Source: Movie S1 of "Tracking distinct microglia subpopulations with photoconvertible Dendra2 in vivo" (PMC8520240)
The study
The authors made a knock-in mouse that expresses the photoconvertible fluorescent protein Dendra2 from the Cx3cr1 promoter, which is active in microglia and monocytes, and tested it as a way to tag and follow these cells in the retina.

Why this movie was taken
It is part of the basic description of the line. It is a single-panel, zoomed view of microglia in a live, flattened retinal explant from a male homozygous Cx3cr1 D2/D2 mouse, kept at 37 °C and imaged on a Nikon A1 microscope while a 405 nm laser is scanned over the tissue. Green is the unconverted form of Dendra2 (488 nm excitation); red is the photoconverted form (561 nm excitation); places with both look yellow to orange. There are 11 frames; the printed clock runs from 0.0 to 2.0 sec. The exact frame in which the 405 nm laser starts is not stated. Scale bar 10 µm.

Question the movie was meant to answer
Does the green and red fluorescence of the microglia change during 405 nm exposure, and if so how, how fast and where in the cell?

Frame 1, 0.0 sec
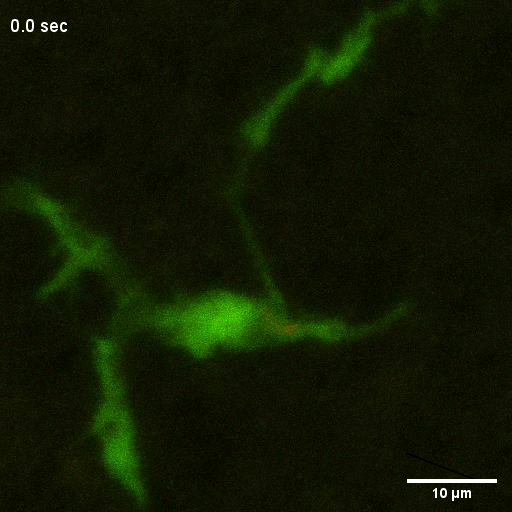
The cell here is a retinal microglion, a resident immune cell that surveys the surrounding neural tissue with branched processes. Its Cx3cr1 promoter is active, so it makes Dendra2, which appears to fill both the roughly 10 µm soma and the processes, as expected of a small soluble protein. The soma is brightest, probably because it is thickest, while the processes fade where they thin or leave the focal plane. A small signal-poor hole in the lower swelling could be a vacuole or phagosome, or a gap between folds of the process.

From other work, 405 nm light absorbed by Dendra2's neutral chromophore cleaves the protein backbone beside it, extending the conjugated system and irreversibly shifting emission to longer wavelengths. The experiment tests how quickly and evenly this happens in living microglia; each molecule converted should leave the unconverted pool.

At 0.0 s that pool is almost entirely unconverted, with little 561 nm-excited signal in soma or processes. The exception is a small patch where the soma narrows into a process. Freely diffusing converted Dendra2 should not stay so confined, so this is more likely autofluorescent lysosomal material, or Dendra2 held in a lysosome, although the frame cannot distinguish these.

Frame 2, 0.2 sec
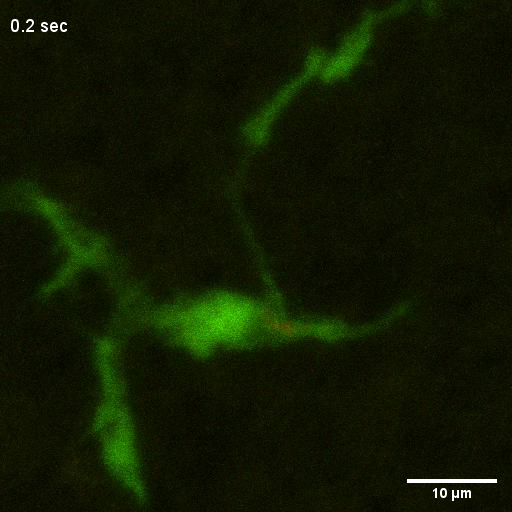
The microglion's Dendra2 pool is still essentially unconverted: neither the 561 nm-excited nor the 488 nm-excited signal has changed detectably in soma or processes. Either the 405 nm scan has not yet started, or the dose so far has converted too few molecules to detect. Two unchanged frames also show that the imaging light alone neither converts nor bleaches the protein noticeably over 0.2 s.

The small patch at the neck of the soma has kept its place and strength. From other work, a free protein of Dendra2's size diffuses at roughly 10 µm²/s or more in cytoplasm, so it should spread a few micrometres in 0.2 s. The patch's persistence therefore modestly supports material confined in or bound to an organelle. Lysosomal autofluorescence excited at 561 nm is known in microglia of young adult mouse brain [PMC10624656], so a lysosome is a reasonable guess.

The gap in the lower swelling is unchanged beyond noise, with a weakly bounded side, so a vacuole and a notch between folds both remain possible. The branches hold their shape, as expected because microglial processes move over seconds to minutes.

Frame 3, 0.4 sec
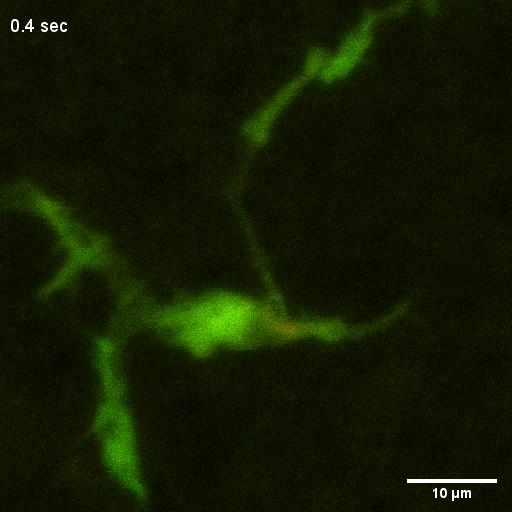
The microglion's Dendra2 has begun to photoconvert, so the 405 nm light most likely reached the cell between 0.2 and 0.4 s. The 561 nm-excited signal has risen in the soma, the processes and the distant swellings of the long branch. Diffusion carries a protein only a few micrometres in 0.2 s, so molecules there were most likely converted where they lay. The first gain is uneven: relative to its protein content, the lower process gains about half as much as the soma, and the neck side gains most.

Unconverted signal has risen too, by about 13–15% in soma and most processes, instead of falling. More protein cannot appear this fast, so the light must be making existing molecules brighter. In the related protein mEos4b, 405 nm light returns molecules that 488 nm light had switched off [PMC10933604]; direct excitation of the unconverted form by 405 nm light is the other likely cause. A slight simultaneous rise in cell-free tissue favours some direct excitation. Either effect would hide early loss.

The neck patch brightens in place, mostly along with the cytoplasm around it.

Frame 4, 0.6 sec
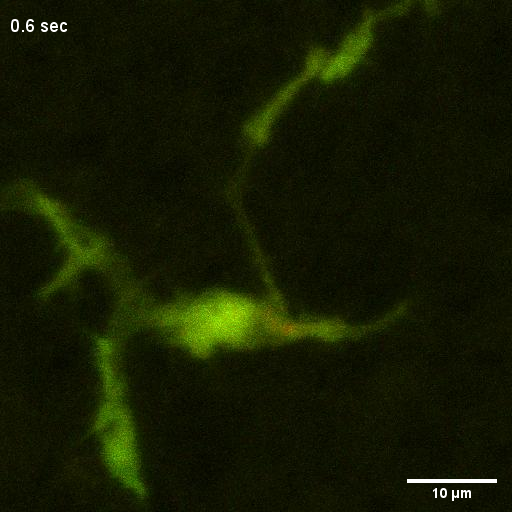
The microglion is now converting its Dendra2 across the whole cell, with gains that match closely from region to region. The lower process, which gained little in the previous interval, now gains about twice as much and keeps pace with the soma; the soma body and distal swellings also gain more than before, while the neck and the process beyond it gain no more. An incomplete or uneven first 405 nm pass followed by a full one would explain this. No front spreads from the soma, which strengthens the case for conversion in place. The soma gains most in absolute terms, probably because more Dendra2 lies in its thicker light path.

Unconverted signal is nearly flat, at most 1–2% lower in most regions, and stays above its level before conversion began. Any loss is therefore still offset by the effect that brightened this form at 0.4 s.

The neck patch stays put but has not brightened beyond the cytoplasm around it, so it stands out less. That favours autofluorescent lysosomal material over a large store of convertible Dendra2, without settling it.

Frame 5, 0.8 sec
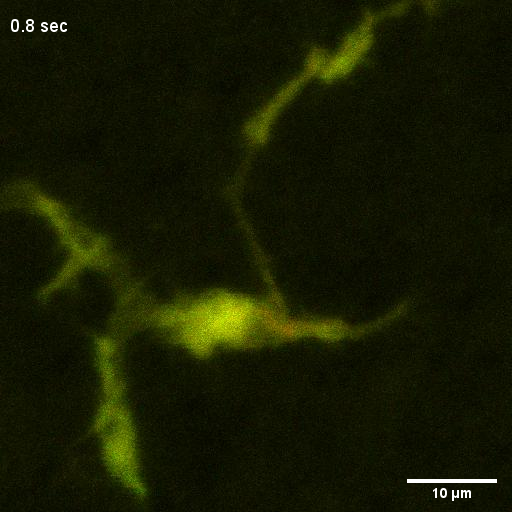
The microglion's converted Dendra2 pool keeps growing at nearly the same rate in soma and branches, while its unconverted signal slips only slightly. The 488 nm-excited signal has lost about 1–2% in the soma and 2–4% in the forked branch and nearer swelling since 0.4 s, and it is still about 10% or more above its level before conversion. A small fall beside a large gain is compatible with molecules switching form, but it is not a measured depletion: the brightening at 0.4 s still masks the true loss, and some bleaching could contribute. Bleaching alone could not produce the gain.

Conversion is cell-wide but not perfectly even. The tip of the lower process keeps the highest unconverted share. That gap opened mainly in the first interval of conversion and is now about the same size, which suggests less initial 405 nm exposure there. Diffusion has had too little time to even it out along a process nearly 20 µm long.

The neck patch and the faint tail from it toward the soma keep their place and extent. The branches show no retraction or beading.

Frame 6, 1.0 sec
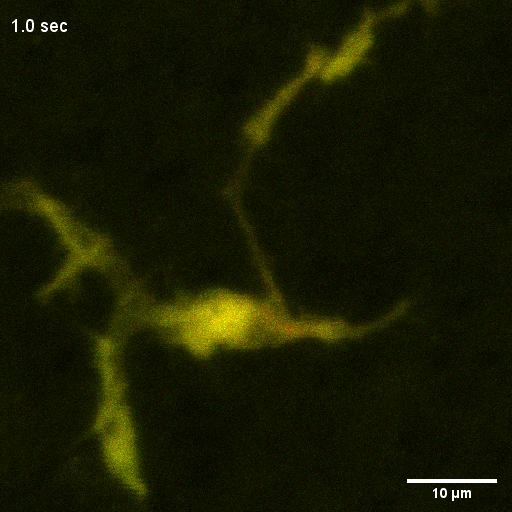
The microglion keeps adding converted Dendra2: the 561 nm-excited signal now about matches the 488 nm-excited signal across the soma. Almost all of that shift comes from the converted form, because the unconverted signal changes by only about 1–2% in most of the cell and remains above its level before conversion. Equal display brightness does not mean half the molecules have switched, because the two forms differ in brightness, each channel has its own gain, and 405 nm light has raised the unconverted signal.

The lower process has shifted strongly too, gaining about as much relative to its content as the soma. Its swelling remains roughly a third of a frame behind the dimmer soma cytoplasm, and its tip more. A pool unable to convert would not keep pace, so a smaller starting dose there fits better.

The thin long branch shows a higher converted share than its distal swellings. Thickness alone should not change the ratio, so local dose or a small autofluorescent contribution is possible. The neck patch holds its position but stands out less as the surrounding cytoplasm catches up, consistent with a fixed organelle signal beneath a rising soluble one. Branch shape is unchanged.

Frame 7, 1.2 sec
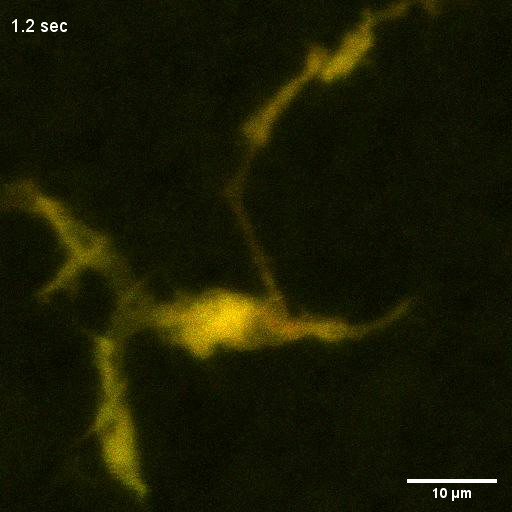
The microglion's converted Dendra2 signal now outweighs the unconverted signal on the display through the soma, the neck and most of the long branch. The 561 nm-excited signal rises again, but in the soma each step is now about a third smaller than at 0.6 s and in most branches about a quarter smaller, before much of the display has saturated. Slowing is expected as convertible molecules run down, although bleaching of the converted form or a nonlinear display could contribute. The 488 nm-excited signal falls by about 1% or less in most regions, so strong unconverted signal remains.

The lower process follows the same course but late: its tip now has roughly the balance the soma cytoplasm had 0.2 s ago, and its swelling lags by about half that. The lag persists although gains are alike, so it fits a smaller initial dose and shows that diffusion from the soma is not equalising the two.

The brightest, rounded part of the soma shifts along with the surrounding cytoplasm. If it includes the nucleus, which Dendra2 is probably small enough to enter, the nuclear pool is converting too.

The neck patch is now only slightly distinct, and the branches keep their shape.

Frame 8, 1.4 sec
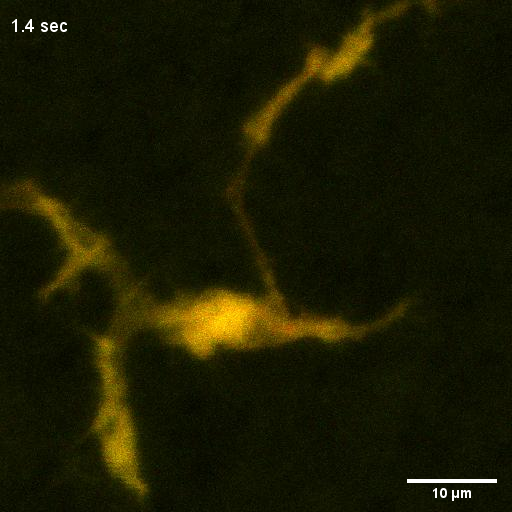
The microglion continues to convert Dendra2 by similar steps in soma cytoplasm, neck, forked branch and lower process. The processes are not overtaking: the lower process stays about half a frame behind the dimmer soma cytoplasm and its tip almost a full frame, while the forked branch runs nearly in step. It seems to catch up only against the bright core, where about one-seventh of the area has reached the display maximum and can show little further gain. A gap that persists despite similar gains again suggests the same convertible protein everywhere, with less initial 405 nm exposure in the lower process.

Unconverted signal changes little in most regions, by 1% or so, with a larger dip in the soma end toward the forked branch and in the tip of the lower process that is close to the noise for such small regions. It still exceeds its level before conversion, so the pool is clearly not exhausted.

The neck patch stays in place, faintly distinct. The processes neither retract nor bead, so there is no visible acute injury from the light, although 1.4 s is too short to exclude it.

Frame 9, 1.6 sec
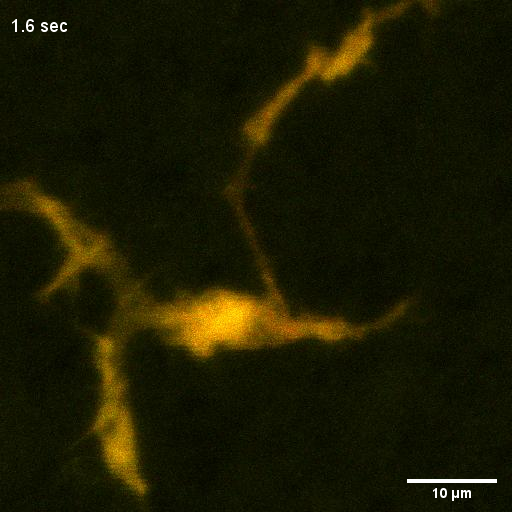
The microglion is still converting Dendra2 throughout its cytoplasm, in steps that are now smaller than at the start. In the dimmer soma cytoplasm the 561 nm-excited signal rises by about a tenth, while the 488 nm-excited signal falls by less than 1%. The converted gain, not loss of the unconverted form, drives the shift, so bleaching alone does not explain it. In the bright core neither signal is a good guide: nearly a quarter of the area is at the 561 nm display maximum, and the unconverted signal there has not changed measurably over this interval.

A nearly steady unconverted signal beside growing converted signal probably means that continued 405 nm light keeps the remaining unconverted molecules brighter than they were at first, so their fluorescence understates how many have switched.

The forked branch and distal swellings shift nearly in step with the soma cytoplasm. The lower process advances by a similar amount and keeps a higher unconverted share, so its lag persists, with little diffusive exchange to remove it.

The neck patch remains fixed and faintly distinct within converted-rich cytoplasm, still compatible with an organelle. Branch shape is unchanged.

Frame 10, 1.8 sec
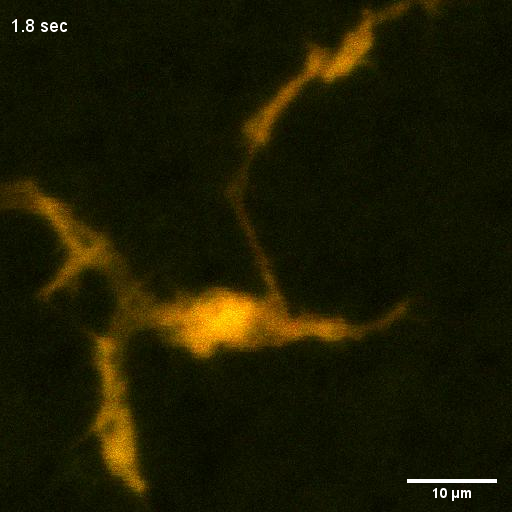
The microglion continues to convert Dendra2, and the pace has clearly slackened. In regions below the display ceiling, the rise per frame in 561 nm-excited signal is now roughly 55–75% of its value at 0.6 s. That is expected if each remaining convertible molecule has a roughly constant chance of switching per scan, so that steps shrink as the pool runs down, but bleaching of the converted form or a nonlinear display could also contribute.

The lower process gains again without closing its gap: it remains most of a frame behind the dimmer soma cytoplasm. Its converted signal rises from its origin down to the swelling, while its unconverted signal falls by about 1% in the swelling and does not fall near the origin. The shift here is therefore almost wholly a gain of converted form. Because its gains keep pace with the soma, a resistant pool is unlikely.

The forked branch and distal swellings take steps of similar size, and unconverted protein clearly remains.

The neck patch is now hard to tell from the converted cytoplasm around it, so it helps little in distinguishing an organelle from soluble protein. The branches keep their shape.

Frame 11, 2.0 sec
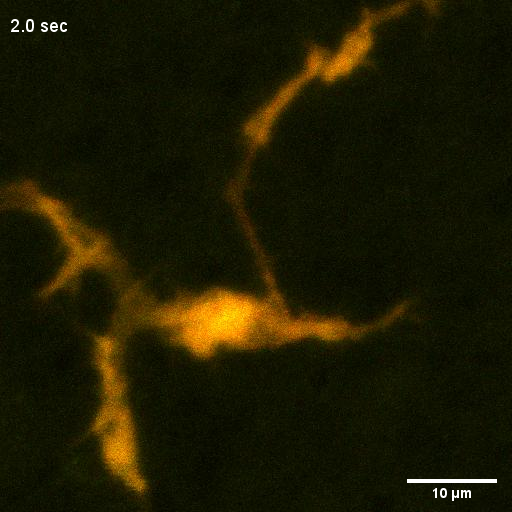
The microglion is still photoconverting Dendra2 when the movie ends, but each step now adds only about half as much converted signal as at 0.6 s in most regions. The 488 nm-excited signal has slipped roughly 4–10% from its 0.4 s level in most of the cell, yet it remains at or above its level before conversion nearly everywhere and has not fallen at all in the stem of the lower process. The movie therefore shows strong production of converted Dendra2 without a net loss of unconverted fluorescence, presumably because the 405 nm light itself makes the remaining unconverted molecules brighter. The core keeps a more mixed look because about 40% of it is at the 561 nm display maximum, so this need not mean that a nuclear or perinuclear pool resists conversion.

The lower process still trails the dimmer soma cytoplasm, by up to about one frame. Conversion became detectable between 0.2 and 0.4 s and has continued for about 1.6 s throughout the soma and branches, without a clear endpoint. Its near-simultaneous appearance everywhere points to local switching rather than spread from the soma.

The branches neither retract nor bead, so the cell is tagged without visible acute damage, though later injury cannot be excluded.

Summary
A retinal microglion makes Dendra2 from its Cx3cr1 promoter, and the protein appears to fill its soma and processes. From other work, 405 nm light cuts the backbone beside the chromophore and irreversibly shifts its emission to longer wavelengths. At 0.0–0.2 s the cell's signal was steady and almost entirely unconverted, apart from a small patch of 561 nm-excited signal at the soma neck. At 0.4 s converted signal appeared in soma and processes, and unconverted signal jumped by about 13–15% in most of the cell instead of falling. Converted signal then rose steadily, matching the unconverted signal on the display in the soma at about 1.0 s and exceeding it from 1.2 s. Unconverted signal slipped only about 4–10% from its 0.4 s level in most regions and ended at or above its starting level nearly everywhere. The converted gain per frame fell to about half by 2.0 s, without a clear endpoint. The branches kept their shape, with no retraction or beading.

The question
Both signals change, but unequally: converted signal rises several-fold, while unconverted signal steps up once and then declines slightly. Conversion and the step both begin between 0.2 and 0.4 s, so 405 nm light probably arrived then. The brightening could be recovery of molecules that 488 nm light had switched off, as 405 nm light does in the related mEos4b [PMC10933604], or direct 405 nm excitation; the movie does not separate them. Conversion occurs throughout soma and processes with no front, so molecules most likely switch where they lie. Outside the saturated core the rise fits a time constant of roughly 1.5–2.3 s, if the display is linear. Location and converted-form direction are clear (compare 0.2, 0.4, 1.0 and 2.0 s). The fraction converted is not: unconverted fluorescence is altered by the light, and about 40% of the soma core reaches the display maximum by 2.0 s.

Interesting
First, unconverted Dendra2 brightens when conversion starts and never falls clearly below its initial level. My confidence in the step is high, but not in its cause. Images taken just before and just after switching 405 nm light off, and 405 nm light without 488 nm, would separate dark-state recovery from direct excitation and reveal the true loss.

Second, the lower process gains only about half as much as the soma in the first interval, then keeps pace but stays up to about a frame behind the dimmer soma cytoplasm. A smaller initial dose with slow diffusive exchange would explain this; my confidence is moderate. A changed scan direction and conversion of one branch alone would test it.

Third, the neck patch stays in place from 0.0 s with little gain of its own, then blends into the converted cytoplasm. Lysosomal autofluorescence, known in microglia of young adult mouse brain [PMC10624656], is my preferred reading, but Dendra2 trapped in an organelle is possible. Lysosome labelling, emission spectra and Dendra2-negative microglia would test this. A fine side projection about 3 µm long on the lower swelling is also present from 0.0 s and persists without clear lengthening or shortening; it may be a filopodium.

